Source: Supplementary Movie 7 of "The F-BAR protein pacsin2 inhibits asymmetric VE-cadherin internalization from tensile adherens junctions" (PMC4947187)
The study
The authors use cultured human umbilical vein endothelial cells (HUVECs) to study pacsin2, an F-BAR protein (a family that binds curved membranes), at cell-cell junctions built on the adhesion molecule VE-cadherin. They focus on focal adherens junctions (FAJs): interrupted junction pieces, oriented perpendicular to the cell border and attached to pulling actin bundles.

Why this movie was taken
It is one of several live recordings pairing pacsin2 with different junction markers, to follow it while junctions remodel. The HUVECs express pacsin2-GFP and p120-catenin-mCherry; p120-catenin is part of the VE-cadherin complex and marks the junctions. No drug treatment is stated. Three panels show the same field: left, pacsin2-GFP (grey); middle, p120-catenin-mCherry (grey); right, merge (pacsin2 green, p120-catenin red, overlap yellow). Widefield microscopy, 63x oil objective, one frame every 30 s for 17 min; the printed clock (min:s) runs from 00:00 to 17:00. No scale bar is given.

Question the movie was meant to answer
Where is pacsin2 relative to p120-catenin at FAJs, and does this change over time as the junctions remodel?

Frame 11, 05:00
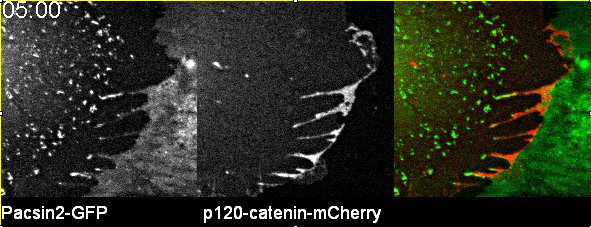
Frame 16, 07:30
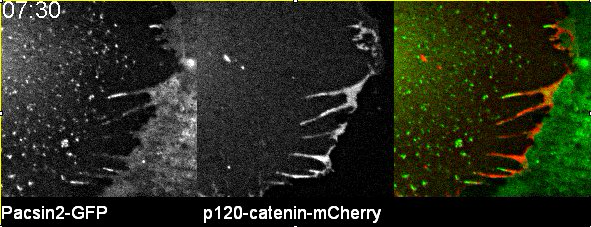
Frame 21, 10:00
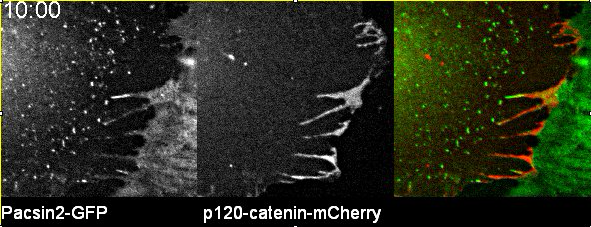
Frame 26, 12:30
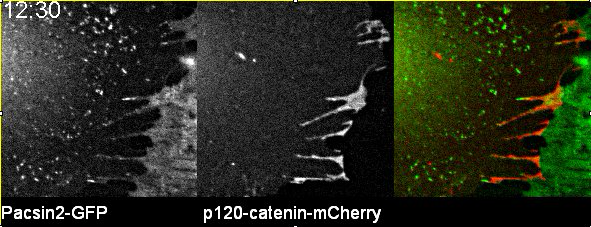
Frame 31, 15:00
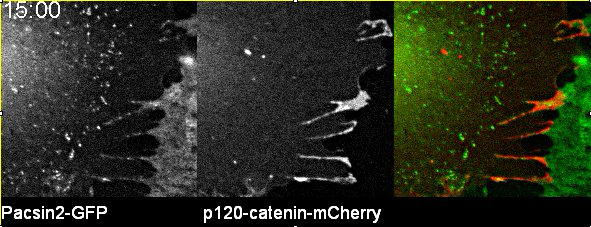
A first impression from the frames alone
Pacsin2 arrives on p120-positive membrane, outlasts the p120 there, then disappears as the FAJ collapses. Frames: the pacsin2 rod strengthens from 03:30 while p120 in the finger is still strong. p120 beneath the rod then declines and its end withdraws toward the base by 10:00. The rod stays, projecting past p120, until about 13:30, and shrinks to a trace as the finger becomes a stub by 15:00. Knowledge: p120 masks a VE-cadherin endocytic motif, and later work places p120 loss before pacsin2 arrival at trailing ends. Inference: the order here is mainly the reverse, so pacsin2 may sometimes stabilise or shape a membrane extension from which p120 is then excluded or released, rather than only responding to p120 loss. This is one FAJ, so it suggests a second route but does not establish one.

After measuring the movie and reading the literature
Pacsin2 reaches two junction fingers before p120-catenin withdraws
In two finger-shaped contacts between blood-vessel cells, the membrane-shaping protein pacsin2 arrived while the junction protein p120-catenin was still there, and p120 drew back from the outer end minutes later, leaving pacsin2 sticking out beyond it for a while.

What cannot be tested comes first: there is no VE-cadherin, membrane or actin channel and no perturbation with p120, so cause is open. The count is small: pacsin2 came before p120 loss in 2 of 2 scorable arrivals in this movie; a third could not be scored and three rods were present from frame 1.

The right cell pulls on fingers poking into the left cell. In the uppermost finger pacsin2 rose from near background to about 140 between frames 8 and 11. p120 in the same footprint was 61-81 before and 87-98 during the rise. By pixel, p120 fell to half a median of 4.75 min after pacsin2 onset, and pacsin2 left 1.5 min after that. Meanwhile pacsin2 projected a median 4-5 px beyond p120. The rod was undetected after 13:30. A second finger gave the same order, measured only at fixed pixels.

Several results narrow the first reader's idea. p120 did not fade evenly under the rod: it held its level just inside its end, and most of the rod kept both proteins for 7-8 min. In two other fingers pacsin2 faded and p120 stayed. So expulsion of p120 by pacsin2 is unlikely. In this one finger pacsin2 came as the end switched from creeping outward to being dragged inward, which fits the paper's link with movement.

Projection past p120 was seen in 4 of 6 fingers; finger H had none, which also argues against a shift between channels. In the alpha-catenin movie one rod projected but arrived on catenin-poor membrane, against the order; another rose without catenin loss. R50D showed no rods by eye. Three movies were only viewed.

The static pattern is known. The source plots VE-cadherin falling where pacsin2 peaks, and a 2026 paper classes 65% of pacsin2-positive junctions as extending beyond VE-cadherin. The nearest paper (2021) says pacsin2 follows p120 dissociation, yet finds comparable recruitment when VE-cadherin cannot bind p120. Independent steps would reconcile both; I could not view its movie.

Best reading: pacsin2 reaches a still p120-loaded finger, the adhesion zone recedes, and pacsin2-coated membrane lags. The order is seen in two fingers; pulling, curvature, tubules and independence from p120 are inferred. p120 per cadherin cannot be judged, and sharpening may enlarge the gap. What is new is a two-finger counter-example to a stated order.

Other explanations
1. p120 leaves first and pacsin2 responds (2021 order). AGAINST in A and B: p120 was at or near its local maximum at arrival. FOR: rod E arrived on catenin-poor membrane, though with alpha-catenin; and a fall in p120 per VE-cadherin would be invisible. 0.2 for A and B.
2. Pacsin2 expels p120 (first reader's suggestion). FOR: the order. AGAINST: both proteins coexist 7-8 min over most of rod A; inside rods D, G and H p120 is 61-136 while pacsin2 is strong. 0.07.
3. Translation and shortening of the finger. Explains much of the fall seen at fixed pixels. Does not explain projection, since both channels would move together. A part-cause, and for B not separated, since B was measured only in lab coordinates.
4. Defocus or thinning. AGAINST: pacsin2 92-152 where p120 is at background, with nearby p120 sharp. Loss of the whole VE-cadherin complex with p120 is not excluded. Defocus 0.03.
5. Channel shift or delay. AGAINST: in the same period (frames 19-21) finger H had gaps of -1 to +1 px and A about 4-9 px. 0.03.
6. Sharpening. Methods describe an unsharp mask for display in other sections. It could darken a faint p120 tail and enlarge the gap: 0.1 for gap size, 0.03 for order.
7. Pacsin2 from the right cell: its weak fill is visible, but the paper's mosaic Movie 4 assigns junctional pacsin2 to one cell. Low.

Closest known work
NEAREST: PMC8110786 (opened; 2021, same group). SAME: pacsin2-GFP and p120-mCherry in HUVECs; in fixed cells p120 is reduced at trailing ends of pacsin2-positive (n=21) but not pacsin2-negative (n=13) junctions. DIFFERS: from live triple imaging (its Supplementary Movie 2 and Fig. 3a, which I could not view) it states that pacsin2 is recruited after p120 dissociates. Its heading says "in parallel", and VE-cadherin mutants that cannot bind p120 recruit pacsin2 at comparable levels.
PMC13404086 (opened; 2026). SAME: 65% of pacsin2-positive junctions classed as extending beyond VE-cadherin; pacsin2 goes with lengthening or static junctions and drops when VE-cadherin is internalised. DIFFERS: VE-cadherin, no p120 order in the passages read.
PMC4947187 (source, opened): static falling VE-cadherin/peaking pacsin2 pattern.
Hayer 2016 (engulfed cadherin fingers): seen only as a citation.
LEFT AS NEW: only the arrival order against p120, in 2 fingers.

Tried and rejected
"p120 declines under the rod": mostly end withdrawal plus movement once plotted from the branch point; that landmark jitters by a few px, so step sizes are approximate. Tip detectors: the first mis-called a vesicle at frame 5 and gave large gaps at frames 12-13; the second failed in frames 9-16 (values near -28) and is trusted only from frame 17. Finger C: adjacent ridges, tracker may switch; pacsin2 and p120 changed together, so not scored. Movie 5 rod E: alpha-catenin already weak (25-37), so it supports projection but speaks against the order. Finger H: no projection. Finger J: no rod passes the detector; after frame 23 the p120 end is not found by the measure. Fingers D, G, H: rods present from frame 1. Earlier claim that other fingers show no gap was too wide: D and G do (0-5 px); only H is a valid zero-gap control. Junction bases saturate. No pixel size, so distances are in px.

